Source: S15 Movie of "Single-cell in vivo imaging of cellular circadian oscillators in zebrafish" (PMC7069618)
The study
The authors made a zebrafish line, Tg(nr1d1:VNP), in which the promoter of the clock gene nr1d1 drives a short-lived, nuclear Venus fluorescent protein. They use it to follow clock-gene expression in single cells of living larvae.

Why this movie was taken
It shows one larva (fish 5 of six) from a cross with Tg(xops:nfsB-mCherry), which labels rod-like cells red, so that rod-like and other pineal cells could be compared. Green is taken to be the VNP reporter; no red is evident in the frames checked. The pineal gland was imaged from the dorsal side by two-photon microscopy, under a 12 h light/12 h dark cycle. Seven panels, left to right: 3.5, 4.0, 4.5, 5.0, 5.5, 6.0 and 6.5 days postfertilization (12 h apart; whole days are dawn, half days dusk). Each panel is an image stack, so the 55 frames are most likely successive depths, not time. Stacks were computationally aligned, which probably explains tilted or cut-off edges and black areas. The larva was anaesthetised for each session and free between sessions. Scale and depth step not given.

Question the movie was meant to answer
How does reporter signal in individual pineal cells compare across ages and times of day, and does it depend on cell type?

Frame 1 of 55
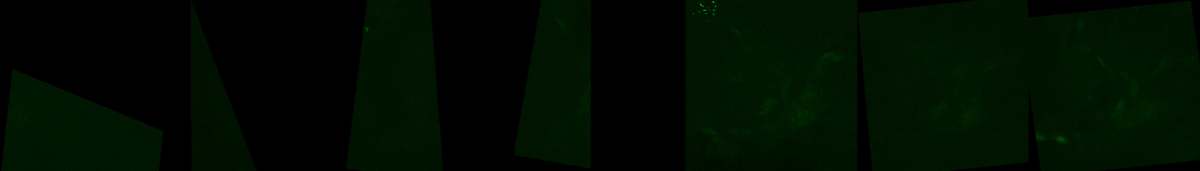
The larval pineal gland, a small organ under the skull roof, contains rod-like and cone-like photoreceptor cells as well as projection neurons. In zebrafish, its photoreceptor cells sense light directly, keep their own circadian clocks and release melatonin at night. Within each clock, CLOCK and BMAL proteins activate genes including nr1d1, whose protein represses bmal transcription and so helps the loop cycle. Because the VNP reporter is short-lived, a nucleus should brighten or dim with recent nr1d1 promoter activity instead of accumulating signal over days. Sampling one fish at alternating dusk and dawn can therefore show both daily changes and any developmental rise in each cell, and a rod-like marker could tie these to cell type, although no mCherry is evident here.

This first plane has probably not reached the main cluster of pineal cells, since no compact group of round, VNP-bright nuclei appears at any age. At 5.5 and 6.5 days, both dusk, the tissue shows only faint, elongated patches, weaker still at the 6.0-day dawn; these could be overlying cells, out-of-focus reporter or autofluorescence. The younger sessions are heavily cropped by alignment, so their darkness is not evidence of a silent promoter. This plane says nothing yet about clock phase.

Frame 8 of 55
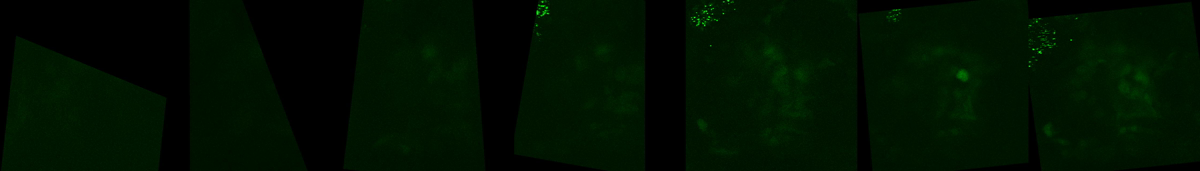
The optical plane is probably reaching the top of the pineal gland, where the first candidate VNP-positive nucleus appears at the 6.0-day dawn. There, one compact, rounded object sharpens and brightens over successive depths, as expected of a single nucleus coming into focus. At the flanking dusks, 5.5 and 6.5 days, the elongated patches give way to dimmer, rounder ones in the same central tissue, so cells are present there too. In zebrafish, nr1d1 expression tends to be high around dawn, so stronger promoter activity could explain the contrast, but one nucleus and imperfect depth matching cannot show a rhythm. Faint patches also emerge at 4.5 and 5.0 days, while the cropped 3.5- and 4.0-day views remain featureless.

The bright speckled clusters off to the side, at 4.5 days and later, are made of granules much smaller than the round nucleus. They are probably pigment-cell granules, whose autofluorescence would carry no clock information.

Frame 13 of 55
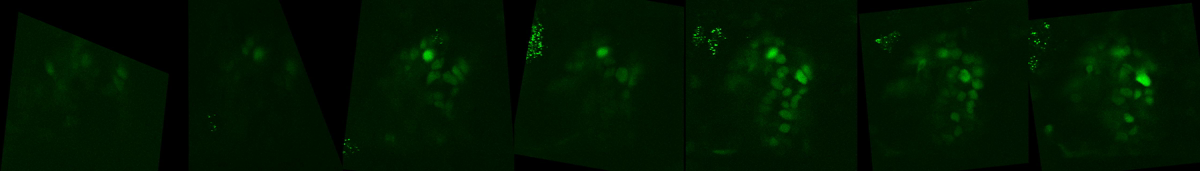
The scan has moved from the roof into the cell-rich part of the pineal gland. Many compact VNP-positive nuclei sharpen together at 5.5, 6.0 and 6.5 days and line up in curved rows, fewer appear at 4.5 and 5.0 days, and only faint ones at 3.5 and 4.0, where cropping still limits comparison.

Neighbouring nuclei at the same depth differ severalfold in brightness, so cells probably differ in nr1d1 promoter output, whether through cell type, maturity or clock amplitude. A bright nucleus at one end of the group recurs in a matching position from 4.0 to 5.5 days and could be one cell revisited.

The first nucleus at 6.0 days dims as focus passes below it. I leaned too far on it as a hint of dawn-high signal, because the dusk groups at 4.5, 5.5 and 6.5 days now look brighter than those at the intervening dawns. VNP protein may lag promoter activity by hours, which could explain this, though depth mismatch remains possible.

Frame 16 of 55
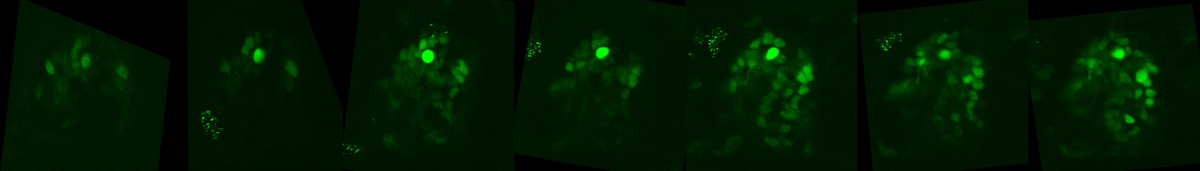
As the optical plane goes deeper, the pineal cells show that nr1d1 reporter output is not one uniform dusk-high pattern. The recurring cell at one end of the gland is now well in focus at most ages, and a matching nucleus can be picked out at 6.0 and 6.5 days too. It is intensely VNP-positive at 4.5, 5.0 and 5.5 days, dawn included, while many neighbours look dimmer at 5.0 than at the flanking dusks. This cell may have a higher baseline of promoter activity, but its display is saturated, so a daily swing could be hidden. It already stands out at 4.0 days and is weaker at 3.5, which hints at a developmental rise.

Scattered nuclei now sharpen at 3.5 and 4.0 days, so some young cells do express the reporter. In older sessions, nuclei form an arc around a dimmer core, perhaps the pineal lumen. Thin processes run inward from cells beside the recurring one, clearest at 6.0 and 6.5 days and fainter at 5.0 and 5.5. They may be reporter outside the nucleus or autofluorescence.

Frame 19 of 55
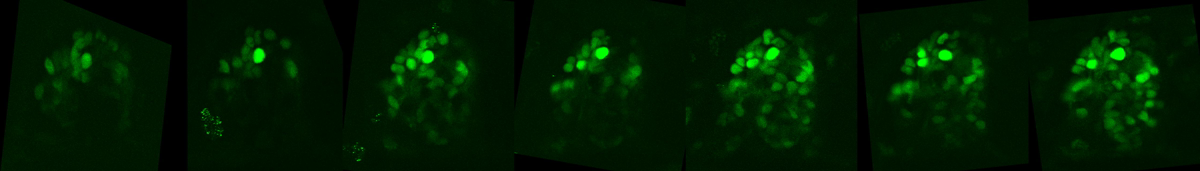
A second strongly VNP-positive cell comes into focus beside the recurring one as the scan deepens, so high nr1d1 reporter output is not unique to a single pineal cell. At 6.0 and 6.5 days its compact nucleus sharpens just beneath the thin processes, which fade as it appears. They may therefore belong to this cell, with some reporter outside the nucleus, perhaps in a neuron or other branched cell. Without mCherry its type stays unknown.

The flank next to this cell now fills with nuclei, while some on the opposite flank pass out of focus, so the gland was probably entered at a tilt. Nuclei also appear within the dim core at 4.5, 5.5 and 6.5 days, weakening my guess that it was simply lumen.

Across this larger sample, many ordinary nuclei still look brighter at 4.5, 5.5 and 6.5 days than at the dawns between, and the 3.5- and 4.0-day cells remain mostly faint. This fits a dusk-high reporter rhythm that strengthens with age, though matching individual cells is still needed.

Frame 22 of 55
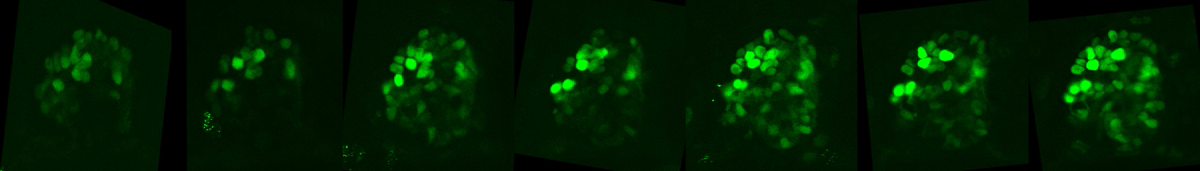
The scan now reaches a group of strongly VNP-positive cells on one flank of the pineal gland, so the high-output population is larger than the pair noted earlier. At 6.5 days, a blurred band on that flank resolves into three separate nuclei. A similar cluster sharpens at 6.0, two adjacent nuclei at 5.0, and a dimmer pair in a matching position at 4.0.

This cluster is intense at the 5.0- and 6.0-day dawns, even though many other nuclei in the gland stay dimmer then than at the neighbouring dusks. These cells may combine a high baseline with a modest or differently phased rhythm, but display saturation could hide a swing and 5.5 days is poorly depth-matched. Their weaker signal at 4.0 days again suggests a rise with age.

At 6.5 days, a faint rim runs from the cluster around a dark, rounded space, with a dimmer nucleus at its edge. It is probably reporter in cytoplasm or a process bordering an unlabelled cell or a vessel.

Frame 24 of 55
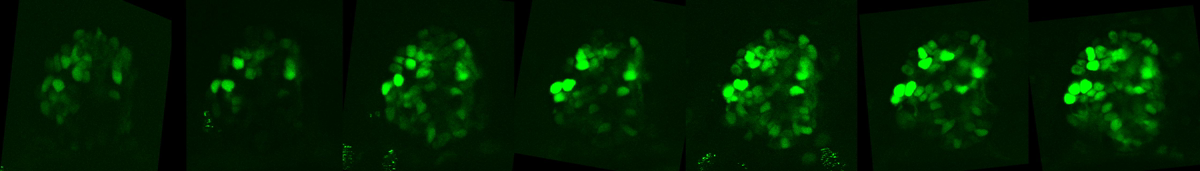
The pineal cells that keep nr1d1 reporter output high now look similar at dusk and dawn. At 5.5 days, the flank cluster comes into full focus as a fused-looking pair with a third intense nucleus beside it, resembling the groups at 5.0, 6.0 and 6.5 days. That eases the earlier depth mismatch: the cluster is intense at both times of day, while many ordinary nuclei at 5.0 days remain dimmer than at 4.5 or 5.5. A high baseline fits, although saturation still prevents measuring any swing.

High output is not restricted to that flank. Across the gland, a compact, wedge-shaped nucleus sharpens at 5.5 days, with a bright counterpart at 5.0, a more moderate one at 4.5 and a faint possible match at 3.5, again suggesting a rise with age. Several less intense nuclei at 5.5 days have a dim centre, probably because a nucleolus or dense chromatin excludes VNP. None of this identifies rod-like cells.

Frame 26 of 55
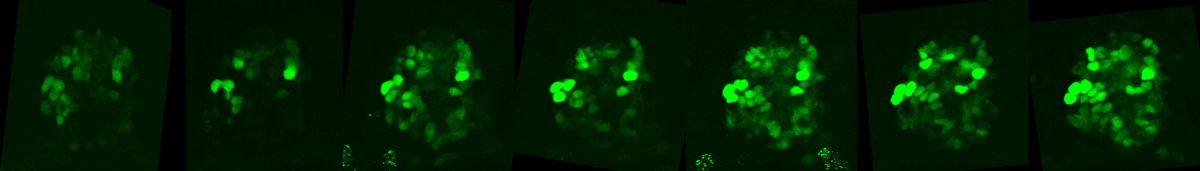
The pineal gland holds strongly VNP-positive cells on both flanks, and they behave differently from most of their neighbours. Beside the wedge-shaped nucleus, a blurred patch resolves at 4.5 days into one large, intense nucleus. Matching nuclei are bright from 4.0 to 6.5 days, at dawn and dusk alike, but the likely counterpart is much dimmer at 3.5.

The two youngest sessions now add a useful contrast. Many ordinary nuclei are visible at the 3.5-day dusk but are faint or missing at the 4.0-day dawn, while the few high-output cells are brighter at 4.0. A simple difference in imaging sensitivity would not shift the two groups in opposite directions. Ordinary cells may therefore already have a dusk-high rhythm while high-output cells raise their baseline, although imperfect depth matching or a different phase could contribute.

At 4.5 days, less intense nuclei sharpen next to the saturated flank pair, so high-output cells sit among ordinary ones, as expected if cell identity matters more than position.

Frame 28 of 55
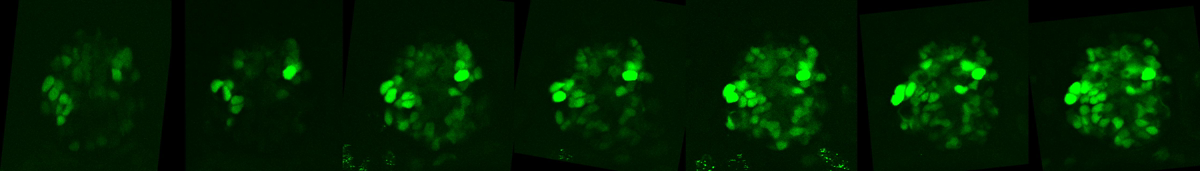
The ordinary pineal cells repeat their dusk-high pattern in a fresh set of nuclei. As focus drops below the flank cluster at 6.5 days, moderately VNP-positive nuclei sharpen there, and similar fields fill in at 4.5 and 5.5 days, while comparable regions at the 5.0- and 6.0-day dawns are dimmer. A daily change in nr1d1 promoter output, read out with some protein lag, fits better as new cells agree, but the saturated cells cannot rule out a sensitivity difference between those sessions.

At 3.5 days, several flank nuclei near the expected site of the high-output cluster are similarly modest, some with dim centres. Future high-output cells may therefore not yet stand out, which fits a developmental rise.

Two bright nuclei at one end of the 6.5-day gland fade within two planes, whereas the flank and wedge-shaped nuclei stay intense. Each cell's brightest plane is thus the fairer comparison. Dark rounded gaps that emerge nearby are probably unlabelled cell bodies or vessels.

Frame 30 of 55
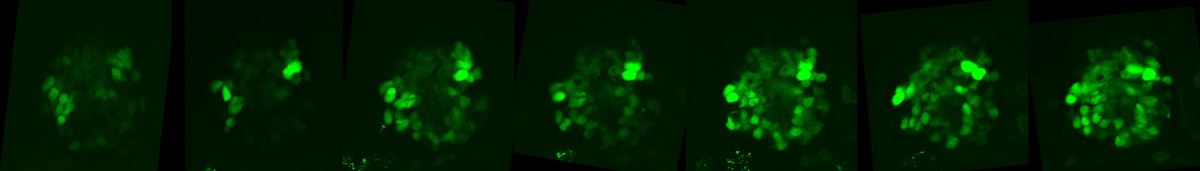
The high-output group on the flank opposite the first cluster contains more than one cell. At 5.0 days a second strongly VNP-positive nucleus sharpens beside the intense one, at 6.5 days an elongated neighbour brightens in the same relation, and a similar partner is prominent at 4.0 and 6.0 days. The pair is strong at three dawns as well as at the last dusk, while only modest nuclei occupy the matching area at 3.5 days. This supports a shared high baseline acquired with age, although saturation still hides any daily swing.

The first flank cluster is leaving focus at 6.5 days as a column of ordinary nuclei sharpens below it. Fine streaks from the cluster now point toward the gland's core, and dim signal surrounds small, round dark spaces. Low-level reporter in cytoplasm probably outlines inward-directed processes and unlabelled profiles. Pineal photoreceptors in zebrafish do extend toward a lumen, but neurons also have processes, so this cannot establish cell type.

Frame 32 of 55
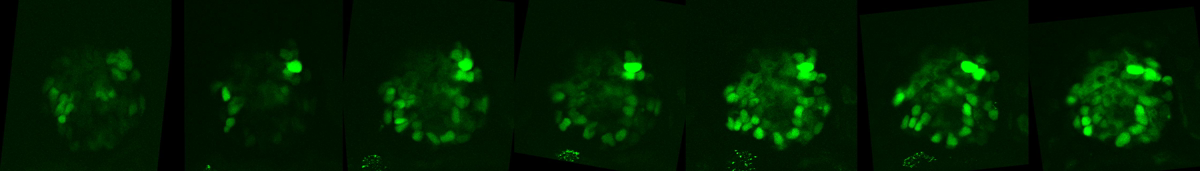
The pineal gland now shows a follicle-like arrangement, with ordinary cells ringing a dim centre. At 6.5 days, nuclei bordering the core fade while rounder ones sharpen along the rim, and 4.5 to 6.0 days also show nuclei around a dim core. In zebrafish, pineal photoreceptors send their apical ends toward a central lumen, so the core may hold lumen and cell processes. I discounted a lumen too readily when nuclei crossed the core, since they may have lain above it.

Within this rim, the dusk-high pattern repeats: matching nuclei are dimmer at 5.0 days than at 4.5 or 5.5, and somewhat dimmer at 6.0 than at 5.5 or 6.5.

On the opposite flank, the elongated partner at 6.5 days becomes as intense as its neighbour, confirming that both are high-output cells. The pair is also saturated at the 5.0- and 6.0-day dawns, whereas nuclei there remain modest at 3.5 days, again favouring an acquired high baseline.

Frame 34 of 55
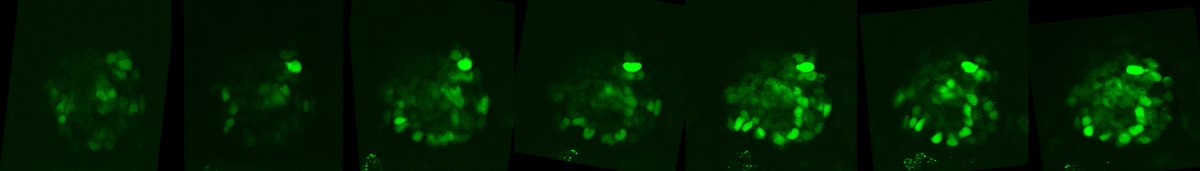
The pineal core contains cells as well as any lumen. As focus drops, weak patches sharpen there at most ages, and at 6.5 days some form rings around small dark centres while a darker space persists beside them. My lumen reading probably fits only that space. The rings could be cytoplasmic VNP around poorly labelled nuclei, or processes cut across.

At 6.5 days the elongated high-output nucleus stays intense as its partner dims out of focus, exposing a thin extension from the nucleus toward the outer flank. VNP has probably spilled into a process, perhaps a photoreceptor's basal process or a neurite, so shape alone cannot identify the cell. Its counterparts are intense from 4.0 days on, at dawn and dusk, and look rounder at 4.0 and 4.5 than at 5.0, which may reflect maturation or a different optical cut.

Rim nuclei remain dimmer at 5.0 than at 4.5 or 5.5 days, but several at 6.0 rival the flanking dusks, so the dusk-high pattern is not equally clear in every cell or cycle.

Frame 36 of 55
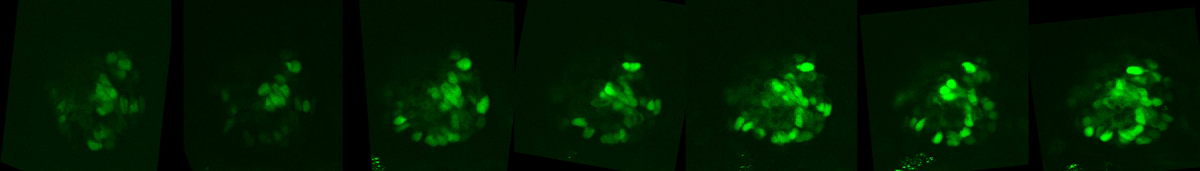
The pineal core contains a compact group of nr1d1-expressing cells that seems to follow a different pattern from the rim. Patches that were blurred at frame 34 sharpen into nuclei at most ages, so much of the diffuse core signal was probably these cells out of focus. A ring persists beside the brightest core nucleus at 5.0 days, and a dark space remains below the group at 5.5 and 6.0.

At the 4.0-day dawn, the core nuclei are about as bright as at the 3.5-day dusk although much of the rim is dimmer. Their likely counterparts at 6.0 days match or exceed those at 5.5 and 6.5. This could reflect a later phase, a higher baseline or another cell type, perhaps neurons, but depth mismatch remains possible and mCherry gives no help.

The elongated high-output profile at 5.0 days now shows two lobes, so it may be two touching nuclei, weakening my suggestion that its shape reflects maturation.

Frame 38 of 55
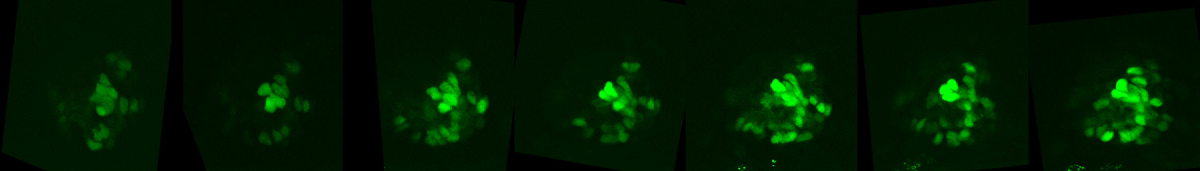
The pineal core now reveals a third set of high-output cells, so strong nr1d1 reporter expression is not confined to the flanks. As the opposite-flank nuclei fade out of focus, two or more core nuclei become intensely VNP-positive at 5.0, 5.5, 6.0 and 6.5 days, and at 6.0 they merge into a saturated, lobed cluster of touching nuclei. At 4.5 days only two lower members of the group intensify while adjoining nuclei stay moderate, so the core is itself a mixture.

The youngest pair is again the most informative because it is less saturated: core nuclei are brighter at the 4.0-day dawn than at the 3.5-day dusk, while rim nuclei in the same plane are similar or dimmer at 4.0. A developmental rise in baseline could explain this, so the separate core pattern I proposed may simply be the high-output behaviour seen on the flanks. A later clock phase remains possible, and cell type is still unresolved.

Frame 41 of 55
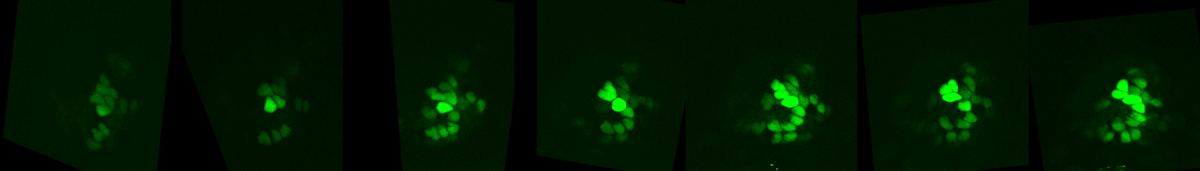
The pineal core's high-output cells seem to reach that state at different ages. A large oval nucleus sharpens beside the first core pair and becomes the most intensely VNP-positive at 5.0 and 5.5 days. A matching nucleus already outshines its neighbours at 4.0 and 4.5 days, yet barely stands out at 3.5. The adjoining upper nuclei are still moderate at 4.5 days but intense from 5.0 on, so they may acquire high nr1d1 promoter output later, although depth matching could mimic part of this.

Ordinary cells in the same plane keep their dusk-high pattern: the rim row opposite the core group is dimmer at 5.0 days than at 4.5 or 5.5, and more modestly so at 6.0 than at 5.5 or 6.5. Since the core stays intense, a general loss of sensitivity at dawn is unlikely.

At 5.5 days, an inner chain of nuclei now sharpens around the dark space while the outermost ones fade, so the follicle-like gland probably narrows with depth.

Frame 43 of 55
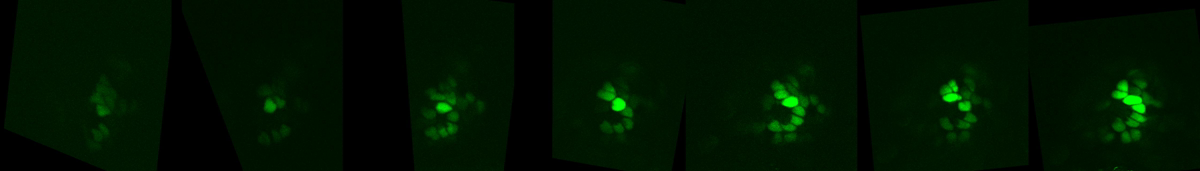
The pineal core still contains one cell with exceptional nr1d1 reporter output, even as the scan leaves most of the gland behind. No clear new nuclei appear at any age, and most dim together, as expected if focus is nearing the base of this cell group. The large oval nucleus remains intensely VNP-positive at 5.0 and 5.5 days, and likely counterparts dominate from 4.5 to 6.5, at dawn and dusk. At 4.0 days it is weaker but still leads its neighbours.

The upper core nuclei fall from intense to moderate within two planes at 5.0 and 5.5 days, so each must be judged at its sharpest plane. At 4.5 days they have already passed through focus, a few planes above this one, without saturating, whereas their counterparts saturated from 5.0 on. This supports the idea that they reach high output later than the oval cell.

In the inner chain around the dark space, nuclei now mostly below saturation are about twice as bright at 5.5 and 6.5 days as at 5.0 and 6.0, extending the dusk-high pattern to this layer. Their close packing around the space fits an epithelium bordering a lumen.

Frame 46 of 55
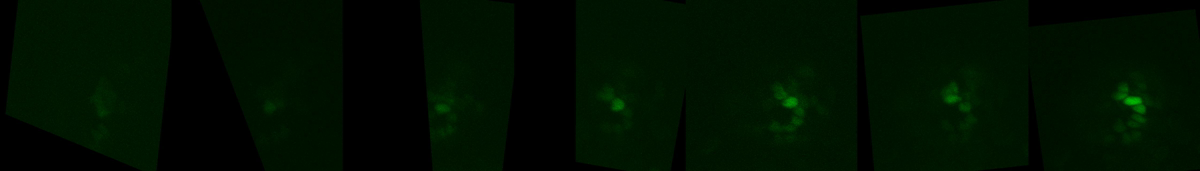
The optical plane is passing beneath the pineal gland's main group of VNP-positive cells: no clear new nuclei sharpen at any age, while those already in view dim in place with their outlines kept. This is probably the out-of-focus tail below them, since two-photon focus is elongated in depth, rather than any change in reporter output.

The dimming helps by bringing the core's most intense cells below saturation. At 6.5 days the large oval nucleus still clearly outshines the adjoining one, although both were saturated a few planes earlier, so nr1d1 output looks graded even among high-output cells, though their depths may differ.

The oval nucleus's likely counterparts are now about 30% dimmer at the 5.0- and 6.0-day dawns than at the 5.5-day dusk, and about half their 6.5-day level, hinting that this high-output cell also has a dusk-high swing that saturation hid. The upper core nuclei give no such hint, being at least as bright at 6.0 as at 5.5 days. The chain around the dark space is much fainter at both dawns, so ordinary cells may swing more. A small depth offset could mimic any of these differences.

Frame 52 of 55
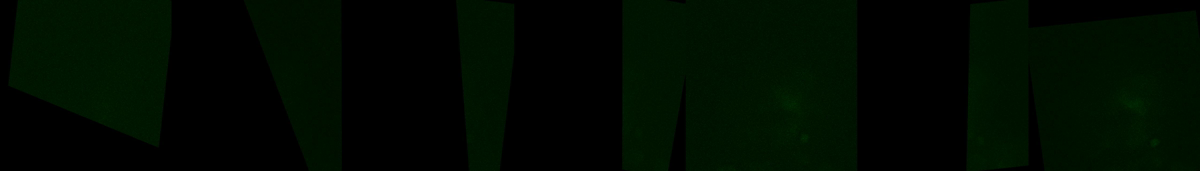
The pineal gland's main cell cluster has been left behind, but a few faint VNP-positive objects lie deeper. A small compact spot sharpens just beyond the end of the chain around the dark space, is clearest about two planes before this one, and then fades as the core blurs to haze. It recurs in a matching position in all five older sessions, so it is probably a fixed cell, either at the pineal's lower edge or in the brain beneath. A few larger, very dim rounded bodies pass through focus nearby at 6.0 and 6.5 days and may be weakly expressing cells.

At its clearest plane the spot is strongest at 6.5 and 5.5 days, weaker at the 6.0-day dawn, weaker still at 5.0 and barely detectable at 4.5. This fits a dusk-high reporter rhythm on top of a rise with age, and argues that it is a VNP-expressing cell. It is smaller than the core nuclei, though, so an autofluorescent body is still possible, and one dim object is weak evidence.

Most of the core is now cropped out at 4.0, 4.5, 5.0 and 6.0 days, so its absence there says nothing about nr1d1 promoter activity. The persisting haze at 5.5 and 6.5 days is probably out-of-focus light from the brightest core nuclei.

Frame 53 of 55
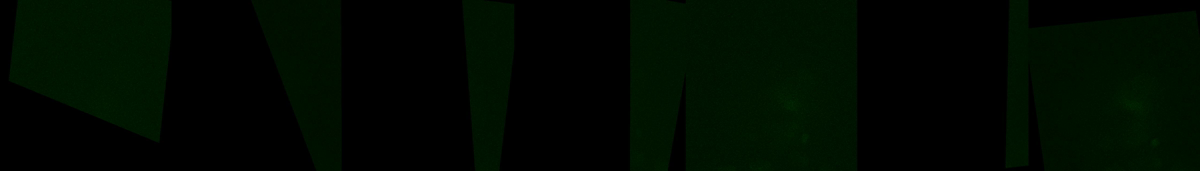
The pineal cells show no new nr1d1 reporter activity here; the optical plane is simply moving farther below them. At 5.5 and 6.5 days the small deep spot dims in place and the core haze weakens, without any clear new nucleus sharpening. The spot's fading over a few planes, in both sessions, fits a small body with limited depth, but does not settle whether it is a VNP-positive cell or an autofluorescent one.

The fainter 6.0-day counterpart is lost because alignment has cropped away its position, not because a promoter has switched off. Its brightest plane had already been passed while it lay well inside the field, so its lower signal at that dawn remains a fair, if single, comparison. Core haze is now visible only in two dusk sessions, while the 3.5-day view still covers the core but shows almost none, in keeping with its weaker young nuclei. These last planes therefore cannot compare dawn with dusk in the core, and the absence of mCherry still leaves the cell-type question open.

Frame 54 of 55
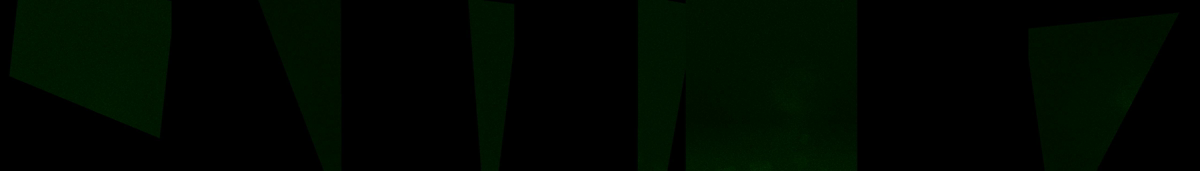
The pineal gland shows no visible biological change in this plane; what remains is out-of-focus light from its core cells. At 5.5 days the core's haze is still faintly detectable and no new nucleus sharpens, which fits light from the strongly VNP-positive nuclei above. The small deep body beyond the chain leaves at most a weak trace there. Its location is lost altogether at 6.5 days, where alignment now cuts through the core, so neither loss means that an nr1d1 promoter has switched off.

A dim band across the whole 5.5-day field, which ignores cell boundaries, suggests that the aligned stack is running out there too, so even the fading of the haze is not a clean measure of depth. The body's identity therefore stays open. The case for dusk-high ordinary cells alongside cells with a high baseline rests on the shallower planes, and without mCherry neither pattern can be assigned to rod-like cells.

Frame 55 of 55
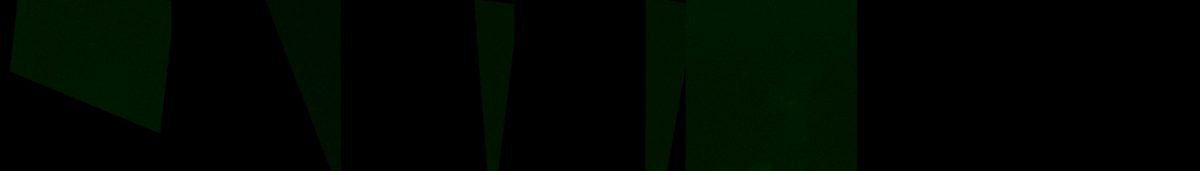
The pineal gland shows no new nr1d1 reporter activity in this last plane, and the 5.5-day dusk session is the only one in which core light is still visible. Its haze persists as a small, faint patch without nuclear outlines, as expected of out-of-focus VNP light from the bright core cells above. The 3.5-day view still covers most of the core but shows no such light, fitting its weaker nuclei. The 6.5-day tissue has dropped out of the aligned stack entirely, which says nothing about its cells. The dim band I took as the 5.5-day stack running out is gone while the field remains complete, so it was probably a passing imaging or alignment effect.

Over the whole scan, the best-supported reading is that many ordinary pineal cells have a dusk-high reporter rhythm, while a smaller set on both flanks and in the core acquires a high baseline with age. Saturation and imperfect depth matching leave that set's daily swing uncertain, and without visible mCherry neither pattern can be tied to rod-like cells.

